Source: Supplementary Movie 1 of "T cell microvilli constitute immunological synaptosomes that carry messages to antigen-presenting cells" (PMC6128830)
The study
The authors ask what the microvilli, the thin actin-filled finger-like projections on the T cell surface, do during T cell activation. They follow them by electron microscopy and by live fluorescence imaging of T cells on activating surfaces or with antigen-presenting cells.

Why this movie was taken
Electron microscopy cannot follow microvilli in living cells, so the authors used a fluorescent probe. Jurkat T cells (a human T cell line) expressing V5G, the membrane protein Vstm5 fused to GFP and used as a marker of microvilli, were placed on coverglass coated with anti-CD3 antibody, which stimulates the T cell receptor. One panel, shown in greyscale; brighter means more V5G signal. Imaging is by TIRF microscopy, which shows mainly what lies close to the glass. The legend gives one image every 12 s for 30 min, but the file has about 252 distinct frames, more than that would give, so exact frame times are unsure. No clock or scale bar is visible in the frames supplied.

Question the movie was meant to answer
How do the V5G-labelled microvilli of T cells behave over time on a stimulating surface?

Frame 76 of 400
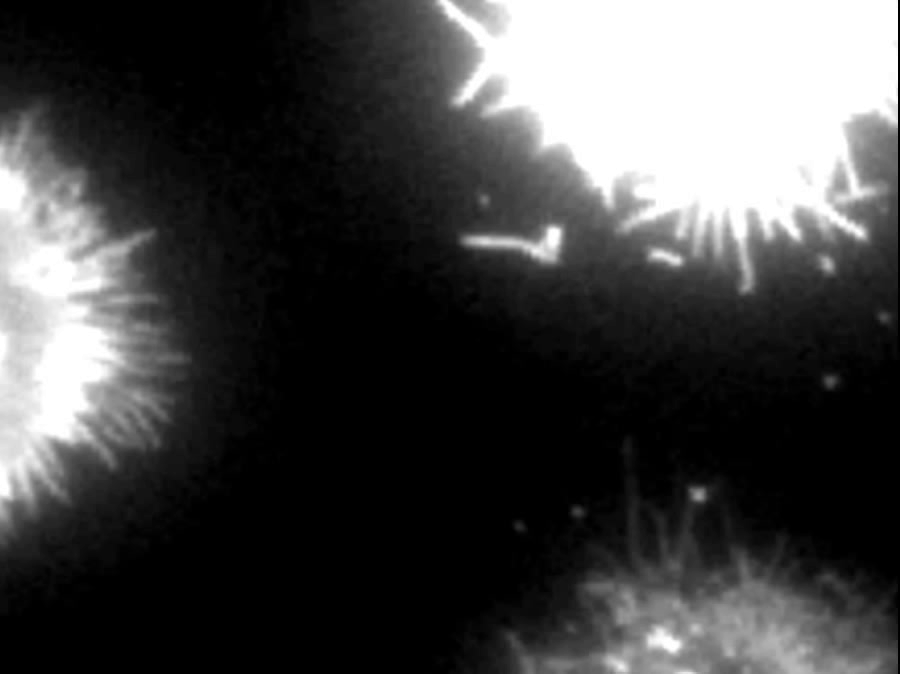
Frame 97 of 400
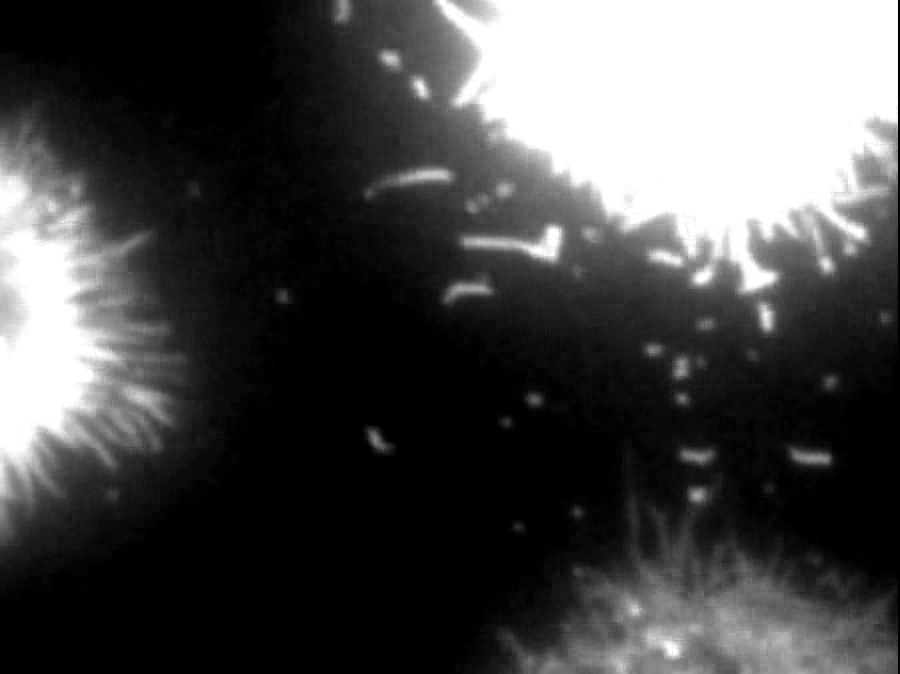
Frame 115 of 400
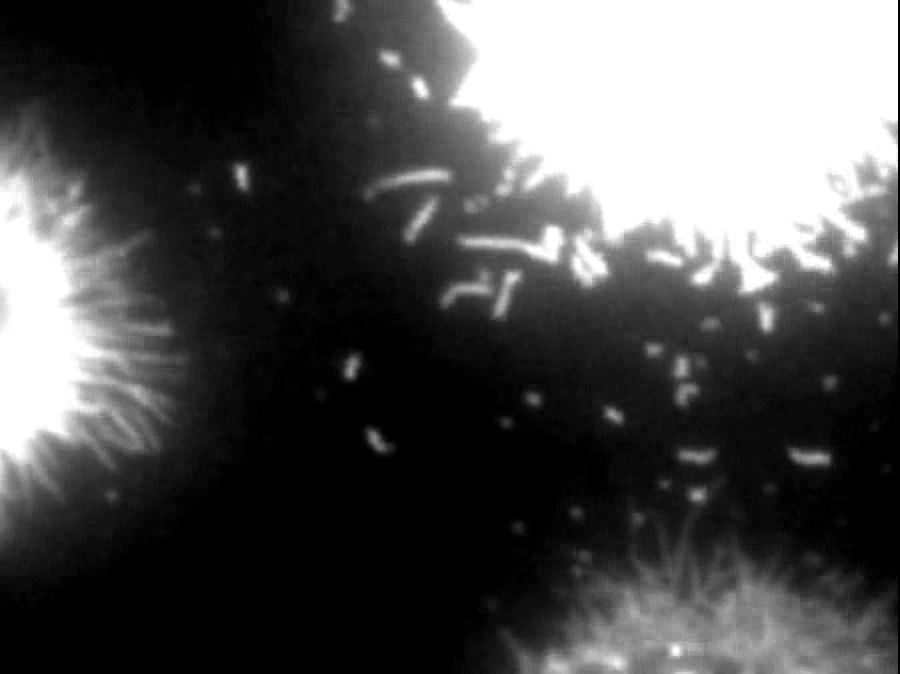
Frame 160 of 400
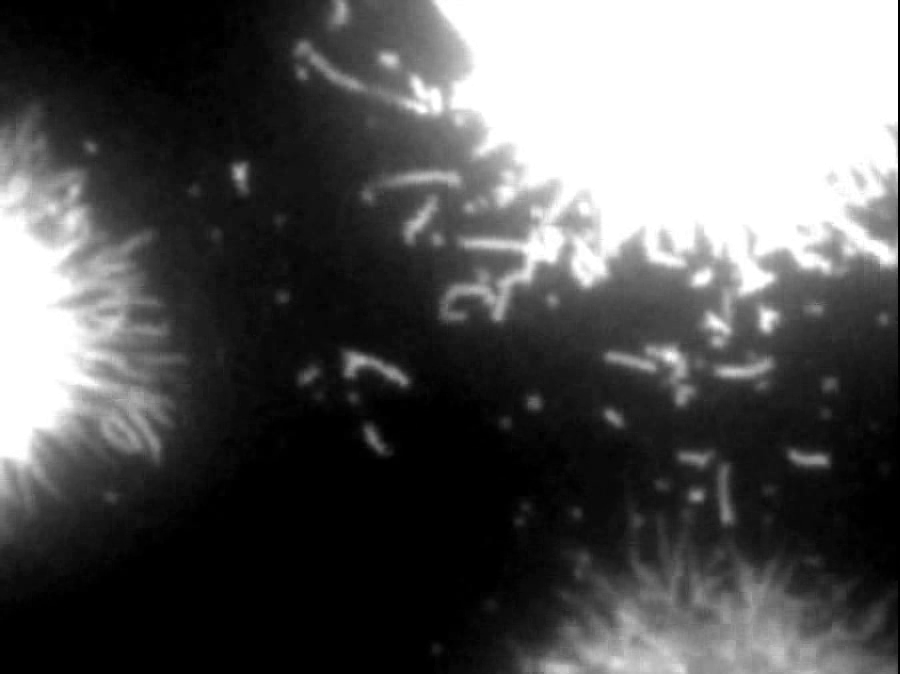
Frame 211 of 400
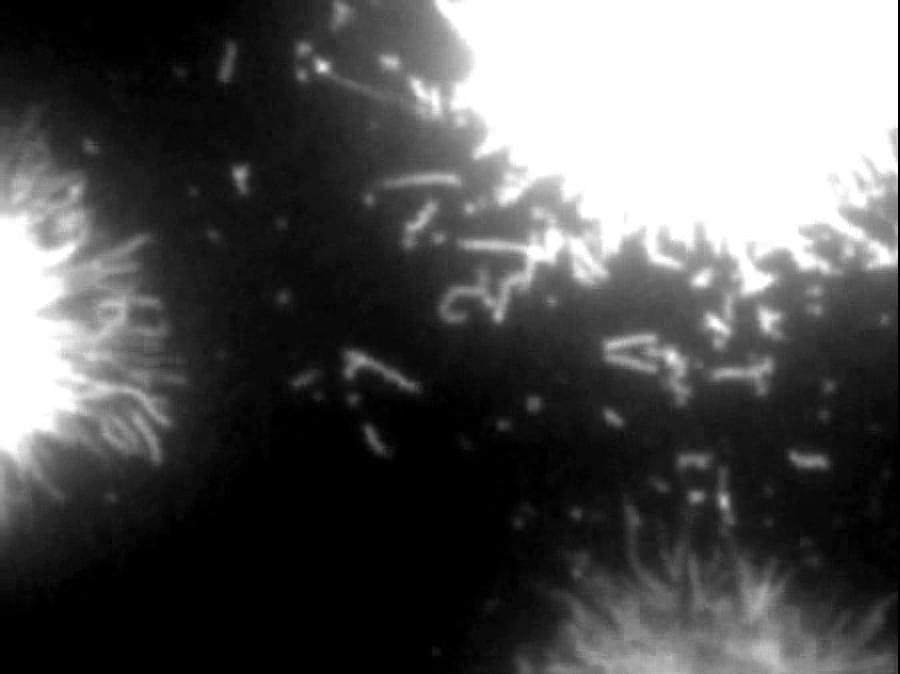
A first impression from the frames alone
A delayed, time-limited burst leaves microvillus-like membrane on bare glass. Seen: open glass is almost free of V5G until about frame 68. Spots, rods and filaments then appear from frame 76, keep accumulating through about frame 160, slow by 211 and almost stop later. Most stay exactly in place. The bright cell's edge has nearly stopped advancing while many of them arrive. Inference: the cell passes from spreading to a release phase of limited length, as if a finite pool of microvilli is shed and then held by receptor-antibody bonds. This is not a trail left by a migrating or retracting cell. It could be a way to hand receptor-bearing membrane to a partner surface. Caution: background texture also changes between frames 68 and 76, so a focus or TIRF-angle shift may have sharpened the apparent onset, and cells outside the view could contribute.

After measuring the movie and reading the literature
T cell fragments arrive suddenly on bare glass
In this one recording, 37 of 40 tracked pieces of T cell membrane appeared between about minutes 5 and 13 on antibody-coated glass that the cell body had not covered; how they got there and which cell they came from is untested.

The burst is real in this one field; its mechanism is untested. There is no depth information, non-stimulating control movie or replicate, so detachment, source cell and route to the glass remain inference.

The file holds 142 distinct images, 28 minutes at the stated 12 s, and the paper's Fig. 2f has matching times. On glass outside the cell mask, 40 deposits were tracked: none in the first five minutes, 37 between minutes 5 and 13, three more by minute 18, then none. Counting all glass exposed at each moment gives 6 arrivals, then 53, then 4. The onset is sharp but not absolute, and some early pieces were joined or overrun by the spreading cell.

A focus change cannot be wholly excluded: the neighbours' fingers lose sharpness near onset. It is a poor sole cause. Deposits start at different times over eight minutes, 37 of 40 from almost no signal, and artificial spots of about half the typical height were found in 90-98% of early trials; spots below about 20 grey levels would be missed.

How they appear matters. Of eight rods far from the bright cell, six gained two-thirds or more of their pixels within 24 s, and seven lie across the radial direction. That looks like pieces touching down rather than being left at an edge. Against loose pieces, the two longest filaments filled in toward the cell and early rods grew from a dot back to the cell, as attached fingers landing tip first would. One attached strand later beaded and drifted inward.

My reading, about 55% likely, is capture from above of long microvilli or severed pieces. The bright cell is the likely source, but the distance gradient is weak and the brightness comparison unsafe, so debris from outside the view keeps about 23%. Neither a finite pool nor a release phase is shown: used-up antibody sites or slowed release would also end the arrivals. The cell edge was slowing, not stopped.

The nearest paper is the source itself. It reports these particles, prints the onset in Fig. 2f, and reports that they need a stimulating surface. It calls the event separation and places the terminal stage after 20 minutes. I found no arrival count, end point or landing beyond the cell there or in passages of three later papers. Movie 4 shows trails behind a crawling cell and Movie 3 no scatter, by eye. What is left as new is a time course and a manner of arrival, from one field. Deciding test: volumetric live imaging with a membrane dye, on anti-CD3 and non-stimulating glass.

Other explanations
1. In-place release at the cell edge or pieces left by retraction: about 17% as the main route of the remote deposits. For: radial pieces close in (3 of the 4 near rods lie within 29 degrees of radial), a beading strand, 8/46 objects with onset running toward the cell at r <= -0.36. Against: the mask never covered these sites, and 37/40 had almost no prior signal.

2. Debris from cells outside the view or carried in with the suspension: about 23%. For: the bright cell is cut by the frame, the density gradient is weak, onset time does not depend on distance (rho 0.06, p 0.70), and haze rises. Against: debris present from the start should land from time zero rather than after 5 min; the lower left gap stays empty by eye.

3. Focus, TIRF-angle or display change as the main cause: about 5%. For: sharpness of the neighbours' fingers falls around onset, and the black level is clipped. Against: staggered steps from zero over 8 min and the injected-spot test.

4. Why arrivals stop (separate question): emptied pool, used-up antibody sites or slowed release cannot be told apart. Detection of peak 25 spots falls from about 95% to 68-78% late, too little to turn 53 arrivals into 4.

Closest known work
PMC6128830 (source, opened) is nearest: same movie, same particles, onset visible in Fig. 2f. Left as new: the arrival count and its end, and sudden appearance on glass the cell mask never covered.
PMC10205730 (opened, passages): same group; microvilli 'molting' on immobilised antibody, large rods at a terminal stage near 60 min and at the rear of moving cells. Differs in timing; no landing ahead of the cell in the passages read.
PMC12318239 (opened, passages): release on anti-CD3/CD28 surfaces and behind moving cells, reduced without Cdc42; no such time course found.
PMC6682677 (opened, passages): review; tearing plus budding enzymes.
Abstracts only: PMC6748831 and PMC7614748 (TCR vesicles budding inside the synapse), PMC8448080 and PMC11257967 (shedding from protrusions in general), PMC9950420 (migrasomes on retraction fibres).

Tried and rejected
Focus or contrast shift as sole origin: rejected on staggered steps and injected spots, but not cleanly, since neighbours' sharpness fell near onset. Wave spreading outward: none (rho 0.06, p 0.70). Tip-first growth as a universal rule: within-object correlations are mixed in sign, 8/46 at or below -0.36 and 10/46 at or above 0.36. Density gradient as proof of source: too weak, withdrawn. Deposit brightness as proof of source: measures not comparable, withdrawn. Faint tethers: not seen for most remote deposits by eye. Registration before image 32 was unreliable and was extrapolated. All counts come from one threshold set, not varied.

